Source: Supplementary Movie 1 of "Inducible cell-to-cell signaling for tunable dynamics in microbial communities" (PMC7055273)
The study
The authors build a quorum sensing circuit in E. coli (MG1655) in which cells need an added plant compound, p-coumaric acid, to make their signalling molecule. In the strain filmed here (iSLC), the circuit is coupled to a lysis gene. The authors test how inducer concentration affects the population.

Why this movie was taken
It follows the iSLC strain in a microfluidic device that generates an inducer gradient. Grey is phase contrast. Green is superfolder GFP, driven by the quorum-sensing-responsive pLux promoter; the paper uses GFP signal as a proxy for population density. Four panels are stacked top to bottom, labelled 0, 15, 110 and 330 nM p-coumaric acid. Each shows 14 growth chambers (traps) in two rows of seven. Traps are about 100 x 80 µm and 1.2 µm high, so their outlines give the scale. 10x magnification, 37 °C, one image every 6 min; the clock printed mid-frame runs from 0 to 1338 min.

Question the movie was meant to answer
How do cell number and green signal in the traps change over time at each inducer concentration, and do traps within a panel behave alike?

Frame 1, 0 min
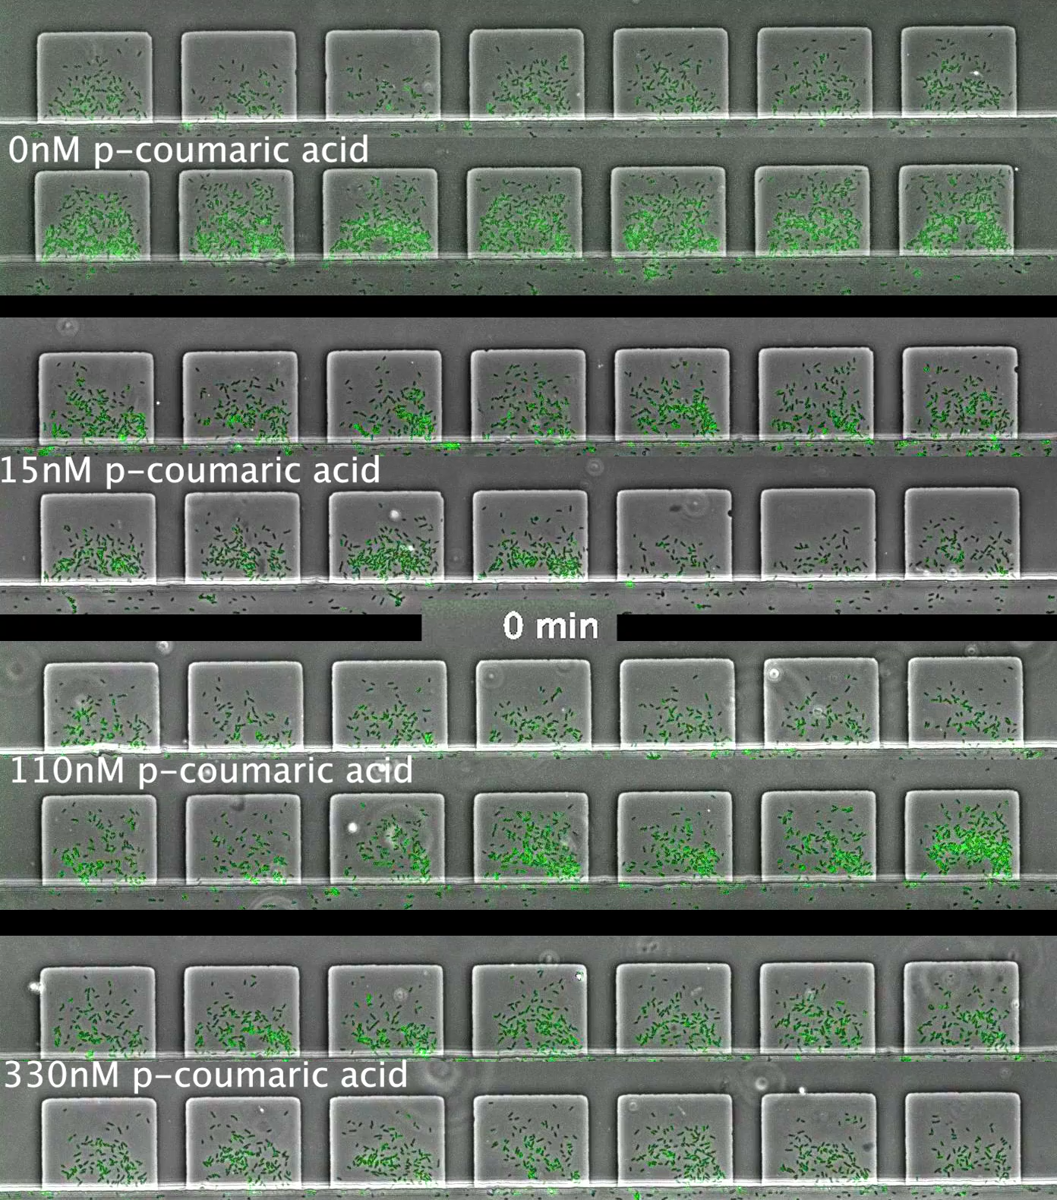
Each trap holds a thin, nearly single-cell-deep population of E. coli, open on one side to a channel that brings medium and inducer and washes away excess cells. In this circuit, cells convert p-coumaric acid into a diffusible signal, probably p-coumaroyl-homoserine lactone made by an RpaI-type synthase. As density rises, the signal should accumulate and, through a LuxR-type receptor, activate pLux, driving sfGFP and, through the coupled circuit, lysis. In other synchronized-lysis strains, a crowded population bursts, the signal washes out and survivors regrow, giving repeated cycles. The experiment asks how the amount of precursor shifts that density threshold: without it cells should simply fill the traps, and with it they should lyse.

At 0 min the populations are newly seeded and far from confluent. Separate rods cluster toward the channel side, leaving the deep ends mostly empty, and I see no clear sign of mass lysis. Seeding is uneven: the lower 0 nM row is among the densest, while two lower 15 nM traps hold few cells. Some sfGFP signal appears in all four panels, even without inducer, so it cannot yet report a dose response. It probably reflects basal pLux activity, protein carried over from preculture, or background and display scaling.

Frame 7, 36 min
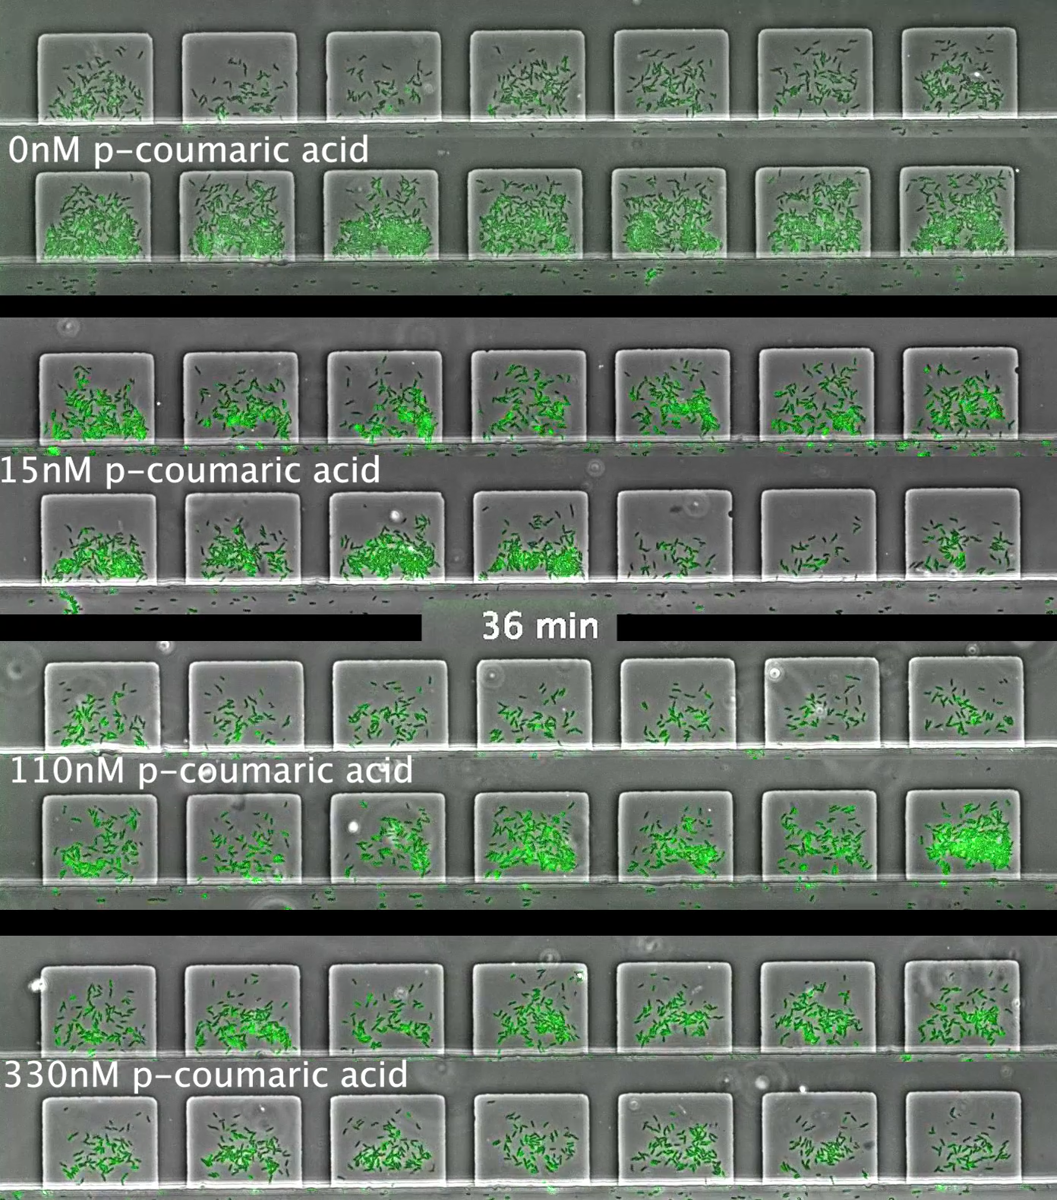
The cells are coming out of their post-loading state and growing. Individual rods are longer than at 0 min, and loose clusters are closing into packed patches near the channel. In sparse traps, such as most of the upper 110 nM row, the cells mainly lengthen with little clear rise in number, which suggests they are adding mass ahead of division after transfer to fresh medium.

sfGFP climbs gradually, most clearly where cells are crowded with inducer present: several 15 nM traps and the densest lower 110 nM trap. The sparse lower 15 nM traps stay dim. The lower 0 nM row is at least as crowded yet shows no comparable brightening, a first hint that pLux activation needs both density and precursor. That is tentative, since packing itself adds up fluorescence and panels may be scaled differently. The 330 nM traps are not the brightest, probably because they are still sparse. No population collapses, so lysis has not visibly begun.

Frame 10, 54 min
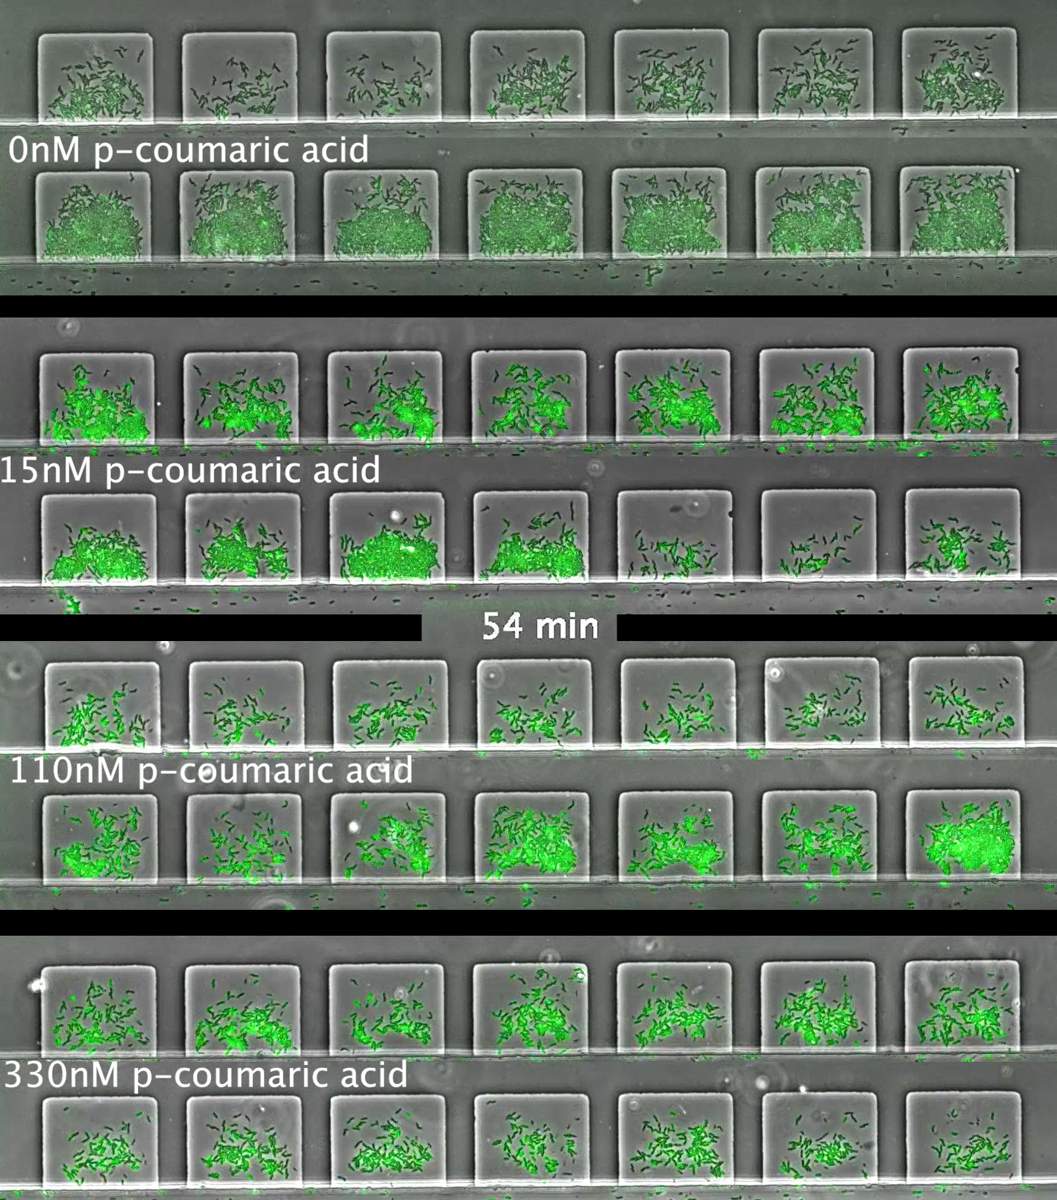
The populations have moved into steady growth, and the dose response is becoming easier to see. Daughter cells stay beside one another in the shallow traps, so scattered groups merge into continuous packed layers that spread toward the deep end. This is clearest in the lower 0 nM row, the crowded lower 15 nM traps and the densest 110 nM trap.

In that 0 nM row, cells pack more tightly yet sfGFP becomes more even and, if anything, dimmer. Growth is probably diluting carried-over reporter faster than basal pLux replaces it, which argues against packing alone explaining the brightening elsewhere. Crowded 15 nM patches and the densest 110 nM trap keep brightening, while sparse 15 nM neighbours remain dimmer, as expected if signal builds up locally. The 330 nM traps also gain about half again in 18 min, almost as fast as the crowded 15 nM traps although their cells are still scattered. Precursor may therefore already let sparse cells activate pLux. No layer opens up or empties, so any lysis protein is presumably still below its killing threshold.

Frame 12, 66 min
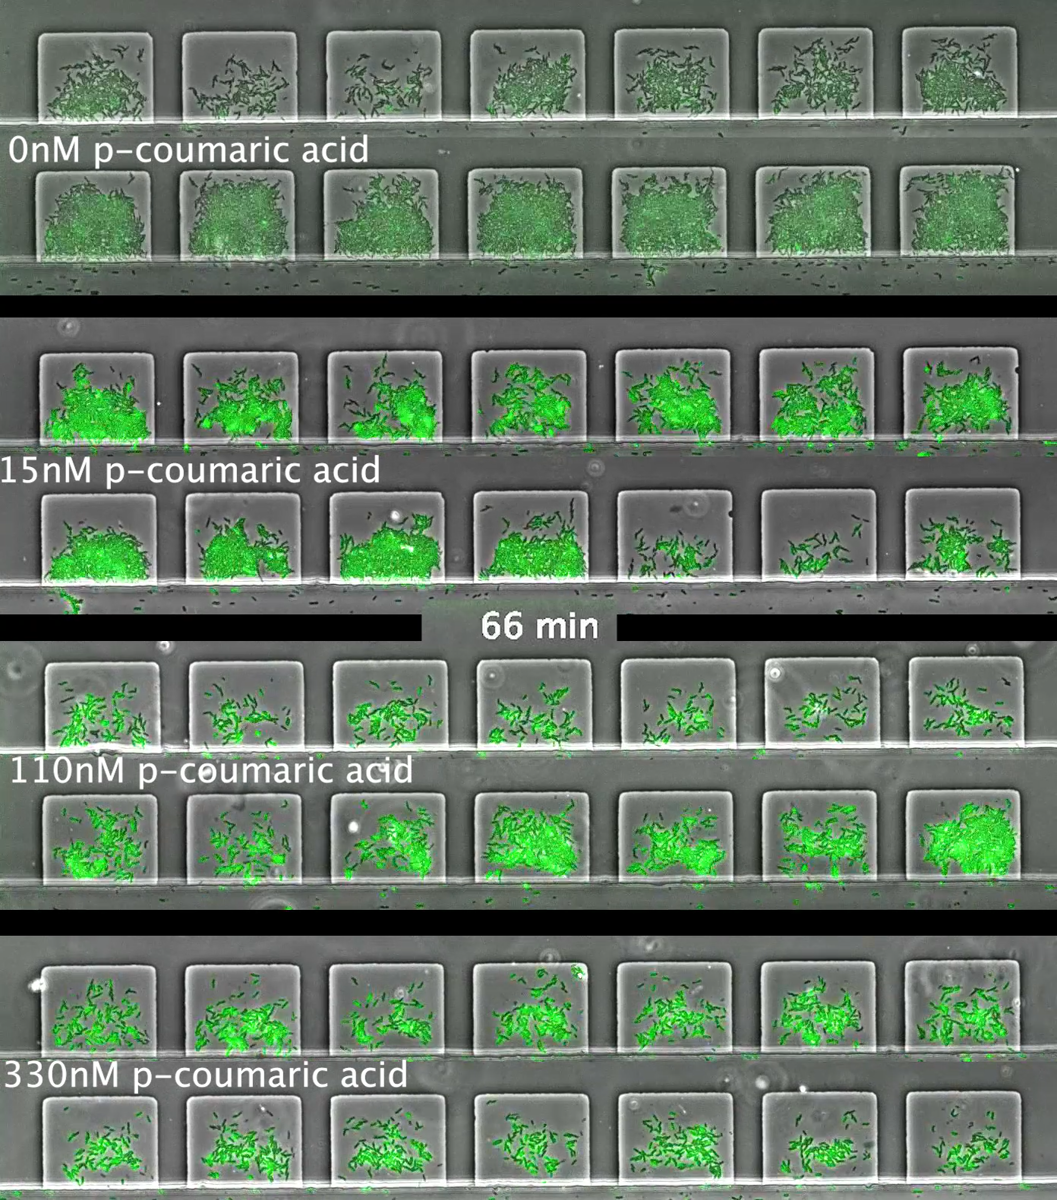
The populations are still in their growth phase, and the cells' sfGFP content is now separating by inducer as well as by crowding. In the lower 0 nM row, packed layers advance nearly to the deep end while the reporter fades further in the brightest cells. The sparser upper 0 nM row stays dim, as expected if growth dilutes a stable protein that pLux barely replaces.

Those upper traps make a fair comparison for 330 nM: at broadly similar or lower density, 330 nM cells are clearly brighter. The sparsest 15 nM traps are dim too, whereas their crowded neighbours expand and glow. Precursor supply probably lets fewer cells sustain pLux activity. Display scaling or different carry-over could contribute.

The 110 nM layers thicken and brighten in the densest traps, while sparse ones mostly gain cell length. No layer clearly opens up, although sfGFP and cell-covered area have stopped rising in several 110 and 330 nM traps.

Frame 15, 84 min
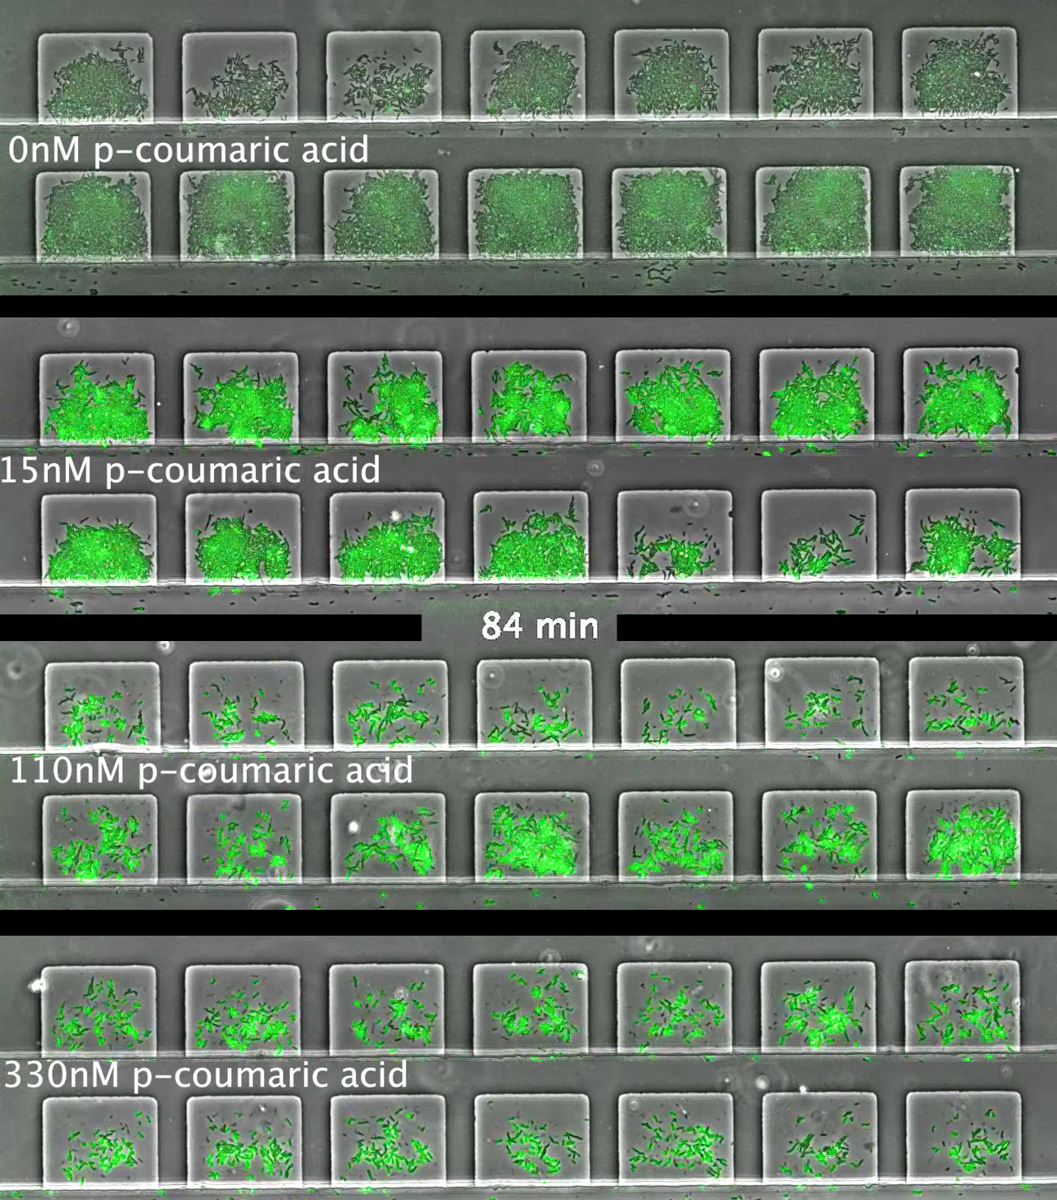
Lysis has probably begun at the two higher inducer levels, while the 0 nM and most 15 nM populations keep growing. sfGFP and cell-covered area stop rising at 60 to 78 min in nearly all 110 and 330 nM traps, then fall. In the densest 110 nM trap, the nearly continuous layer has loosened into separate rods with gaps between them. Cells disappear from inside the traps as well as near the channel, which fits bursting better than washout alone. Many sfGFP-bright cells survive, probably because cells accumulate lysis protein at different rates.

The turn comes at almost the same time in sparse and crowded traps, and at 110 as at 330 nM. Both doses probably hold even the seeded density above threshold, so the delay for making lysis protein, rather than crowding, sets the timing. The sparse 15 nM traps give the key comparison: starting with as few cells or fewer, they fill in. Without inducer, the lower-row cells have nearly filled their traps with little sfGFP, as expected when pLux stays near basal activity.

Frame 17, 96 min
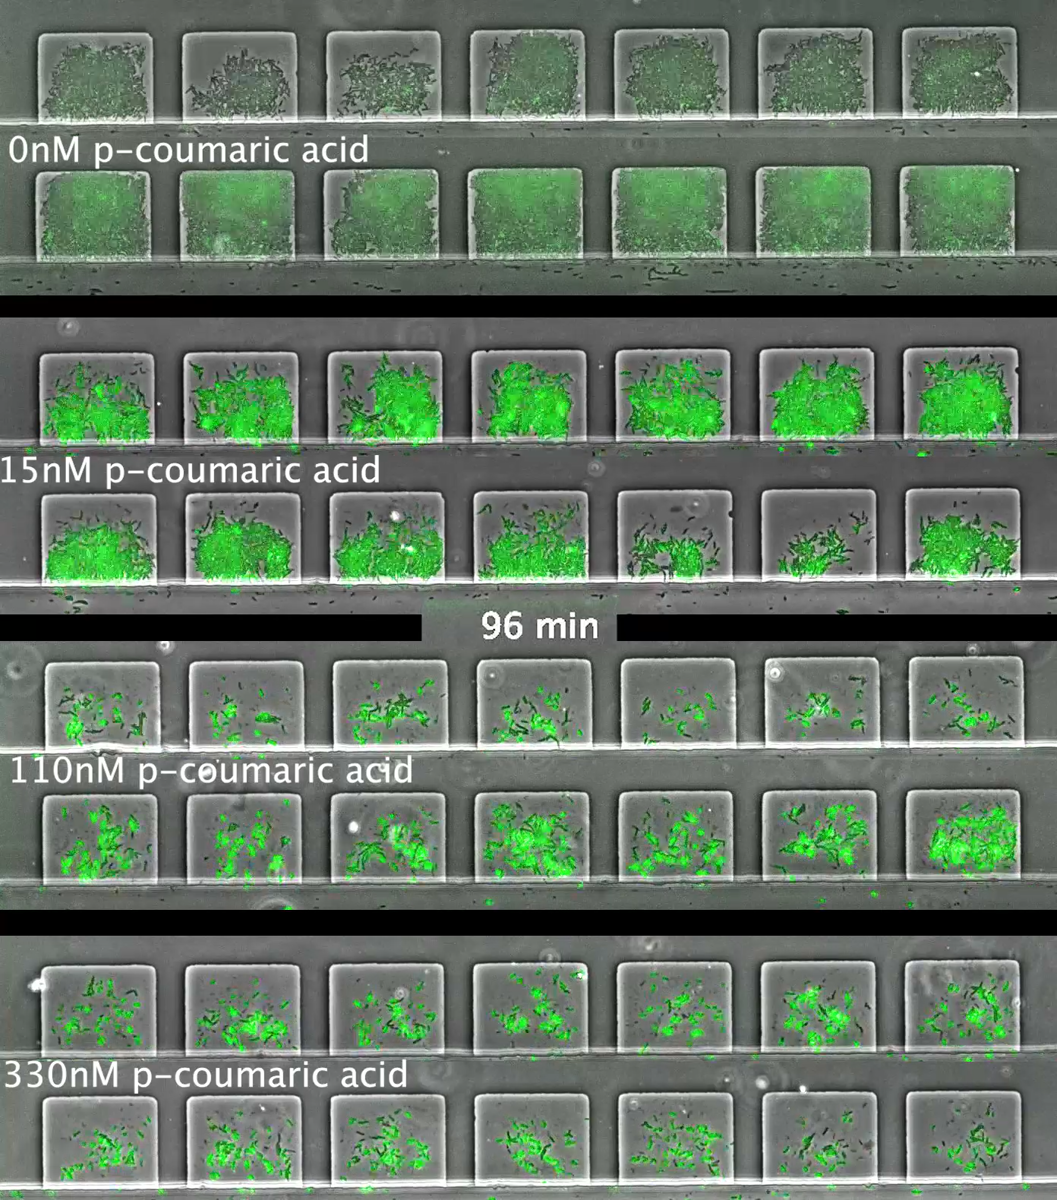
Lysis now appears to be reaching 15 nM, but trap by trap. In the first upper 15 nM trap, the packed layer breaks into patches separated by gaps, and several neighbours loosen at their deep edges, which channel washout alone would not easily explain. The last trap in each 15 nM row still fills in, and the sparse lower traps survive and grow. These 15 nM populations became much denser than the 110 and 330 nM ones before thinning, supporting a density threshold that falls as precursor rises.

At 110 and 330 nM, cells keep disappearing while survivors stay sfGFP-bright. The loss is gradual, probably because individual cells reach lethal lysis-protein levels at different times. Some rods merge into hazy bright patches, possibly damaged cells leaking sfGFP, though focus could contribute.

Without inducer, the lower-row cells essentially fill their traps without lysing. Their weak sfGFP is strongest at the deep end, perhaps because diffusible molecules linger there or because cells pack more thickly.

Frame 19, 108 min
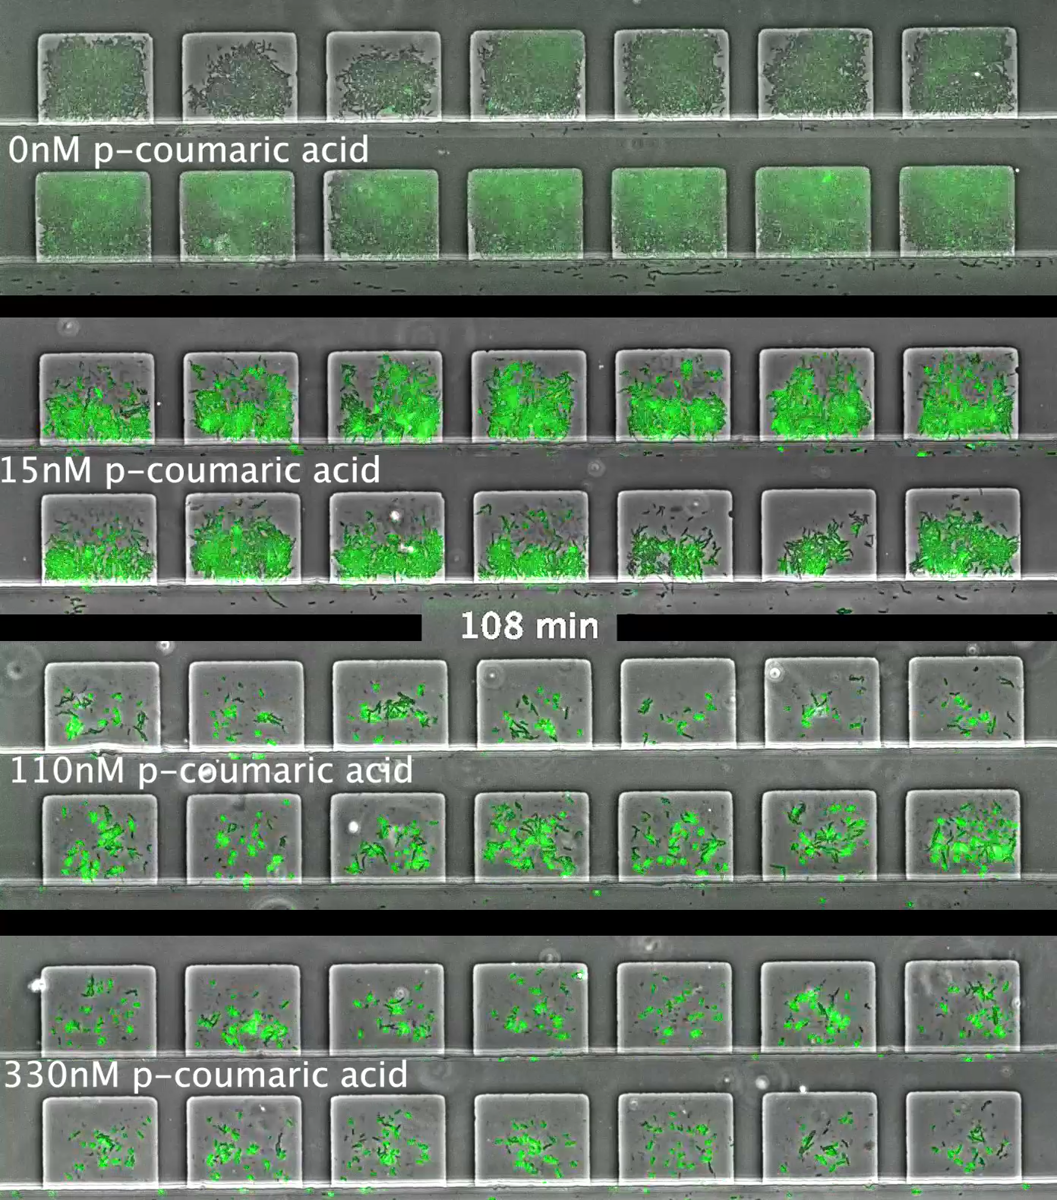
Lysis is spreading through the 15 nM populations, now reaching traps that were still intact. The last upper trap, solidly packed at 96 min, has opened into gaps across its deep half. Its neighbours and the fourth lower trap also lose most cells from the deep side, while denser bands persist near the channel. Signal probably escapes into the flow at the open end and lingers deeper in, though faster growth near fresh medium could also replace losses there. The two sparsest lower traps still fill in and brighten, so they appear to lag in the same approach to threshold.

At 110 and 330 nM, many bright cells now look rounded and hazy, consistent with failing cell walls, whereas crisp, dimmer rods remain in clusters such as the sixth lower 110 nM trap. I earlier treated bright cells as survivors; many were probably dying, and the dimmer rods may be the likelier survivors.

Without inducer, the upper row keeps filling and the lower row stays packed, with no lysis.

